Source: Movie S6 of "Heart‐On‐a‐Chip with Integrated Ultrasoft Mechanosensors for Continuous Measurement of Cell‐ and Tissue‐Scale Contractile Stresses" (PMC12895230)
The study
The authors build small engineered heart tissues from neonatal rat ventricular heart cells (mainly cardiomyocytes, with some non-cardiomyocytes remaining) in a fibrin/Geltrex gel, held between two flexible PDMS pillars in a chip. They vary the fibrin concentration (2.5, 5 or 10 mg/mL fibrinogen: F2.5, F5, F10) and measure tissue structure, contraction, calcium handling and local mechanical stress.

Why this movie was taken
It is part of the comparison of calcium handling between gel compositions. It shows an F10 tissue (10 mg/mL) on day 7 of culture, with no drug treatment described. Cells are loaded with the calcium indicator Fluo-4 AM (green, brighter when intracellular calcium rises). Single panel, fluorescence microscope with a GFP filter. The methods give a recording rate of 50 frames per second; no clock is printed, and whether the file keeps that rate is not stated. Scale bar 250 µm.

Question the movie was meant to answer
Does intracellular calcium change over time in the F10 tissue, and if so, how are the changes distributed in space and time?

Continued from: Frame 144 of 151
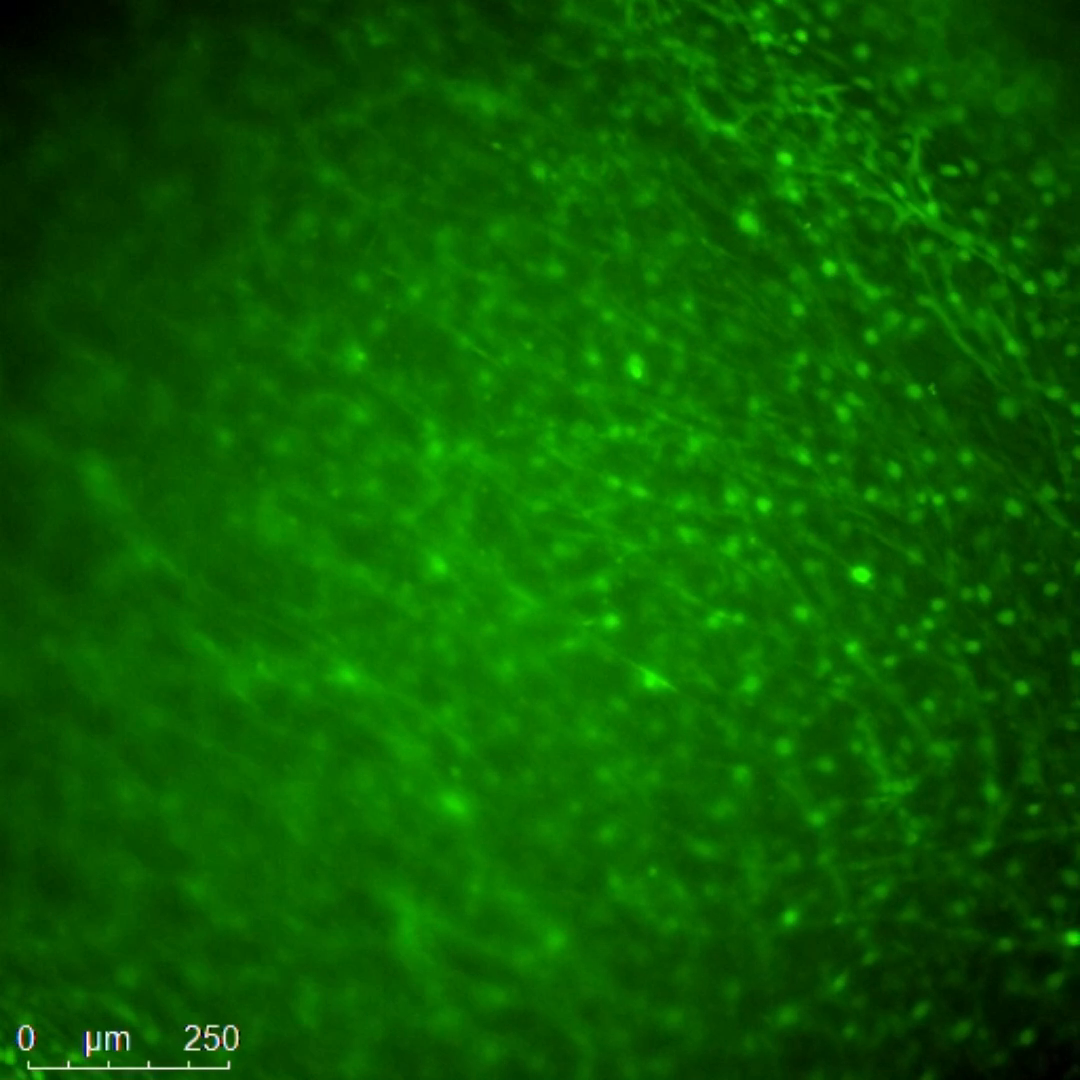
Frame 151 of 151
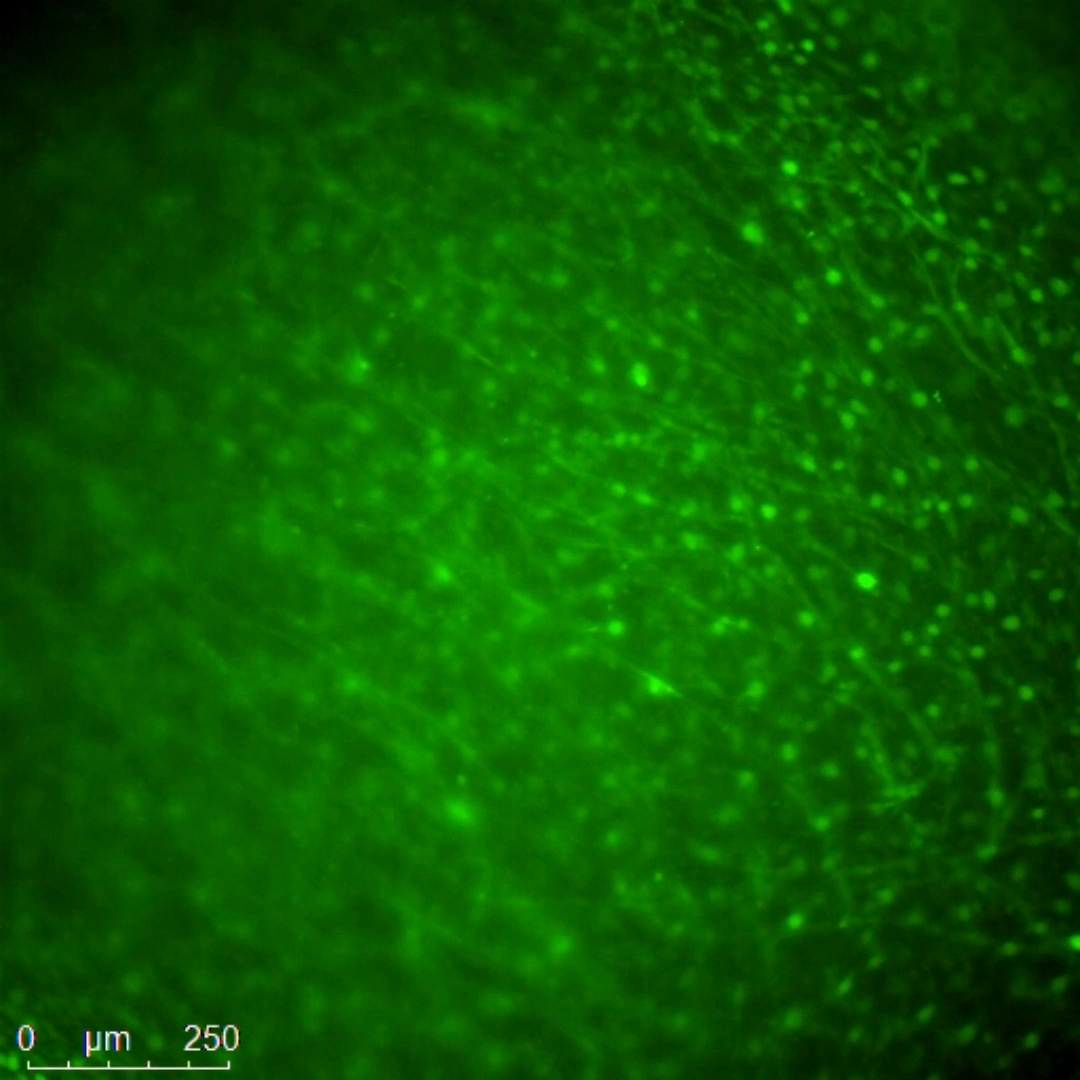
The tissue relaxes from its seventh beat, and both flanks clear calcium after movement has nearly stopped. Cells reverse direction after frame 144 and travel about 10 µm back toward their resting positions, mostly by frame 146, then creep the last 2 µm and hold still. The swing at frame 144 was thus followed by the return expected after an active pull, as in the second beat.

The first group's branching strands fade progressively in Fluo-4 but remain traceable, and the opposite flank's diffuse patches dim too. Since fading continues in almost stationary tissue, SERCA and the sodium-calcium exchanger probably explain the later decline. A little of the rise, under a tenth, is left when the recording ends. Small cells near the opposite flank light alone at frames 145–147.

Across this recording, calcium therefore rises repeatedly but irregularly in this F10 tissue: seven beats, 8 to 41 frames apart, always on both flanks but with a changing leader. In the plane imaged, the middle does not take part as a whole; only scattered cells there fire, on their own timing. The rounded cells never show a clear transient. Pacemaker origin and conduction path remain unresolved.

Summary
In this engineered heart tissue, elongated cardiomyocytes along both flanks raise calcium in brief, repeated transients, pull on the shared gel and then clear the calcium. This probably follows action-potential-triggered release and removal by SERCA and the sodium-calcium exchanger, none of which is imaged directly. There are seven beats, and both flanks fire in every one. The branching strands on the rounded-cell flank reach half of their rise near frames 8, 35, 58, 99, 114, 121 and 142. They lead by about two frames in the first and third beats; the opposite flank leads by up to one frame in the second, fourth and seventh and by about two frames in the fifth and sixth. Each rise takes one to three frames, and about 80% of the rise is usually gone five to seven frames after the peak. Movement follows local calcium clearly at frames 59–60, and the tissue returns to rest before calcium does. In the second and seventh beats the whole region is swung 10–20 µm, first one way and then past rest the other way, probably pulled by cardiomyocytes out of view. Rounded cells are only carried along.

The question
Yes: intracellular calcium changes repeatedly in this F10 tissue. Frames 58–61, 98–100, 112–114 and 119–122 show rises, and frames 64–83 a decline with little motion. In time, the beats are irregular, 8–41 frames apart. In space, average Fluo-4 signal rises by about 20–30% where the response is strongest on the flanks and by less than 2% across the middle, where only scattered cells fire, independently of the beat. The F5 day-7 movie, measured the same way, shows a regular beat about every 8 frames and a rise of several per cent through its middle as well. With one tissue of each, at different focal planes, that contrast cannot be put down to fibrin.

Absolute times are uncertain. About one frame in ten seems to be missing, so the file is probably not a plain 50 frames per second copy. At that rate the 8-frame interval would mean 6 Hz, above the 3–4 Hz that comparable neonatal rat fibrin sheets could follow when paced (PMC7239907). Intervals in seconds are therefore probably underestimates. Motion and stacked cells also hide the conduction path.

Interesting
First, the leading flank changes, and two early beats (14 and then 8 frames after the one before) come from the opposite flank. In those, the far end of the rounded-cell flank fires between the two sides, as if excitation goes around the quiet middle. Competing pacemakers, triggered beats or re-entry could explain this. I am fairly sure of the order, not of its cause. Voltage-dye mapping of the whole tissue with pacing from each flank, plus connexin-43 staining, would separate these.

Second, about thirty sites, mostly in the middle, fire outside the beats while the tissue is still. One thin cell fires near frames 23, 33, 57, 72 and 134, a row of cells near 48 and 110, and a pair near 84, 97, 128 and 137. Their delays after a beat show no preferred value, so they are probably poorly coupled cells with their own rhythm; spontaneous sarcoplasmic reticulum release is the alternative. Faster confocal imaging with ryanodine, or with a pacemaker-current or gap-junction blocker, would test it.

Third, many rounded cells show no clear transient in any beat. They could be non-cardiomyocytes, injured cells or unspread, uncoupled cardiomyocytes. I am confident of their silence in this plane, not of their identity. Troponin and vimentin staining, a viability dye and a caffeine or potassium challenge would tell.

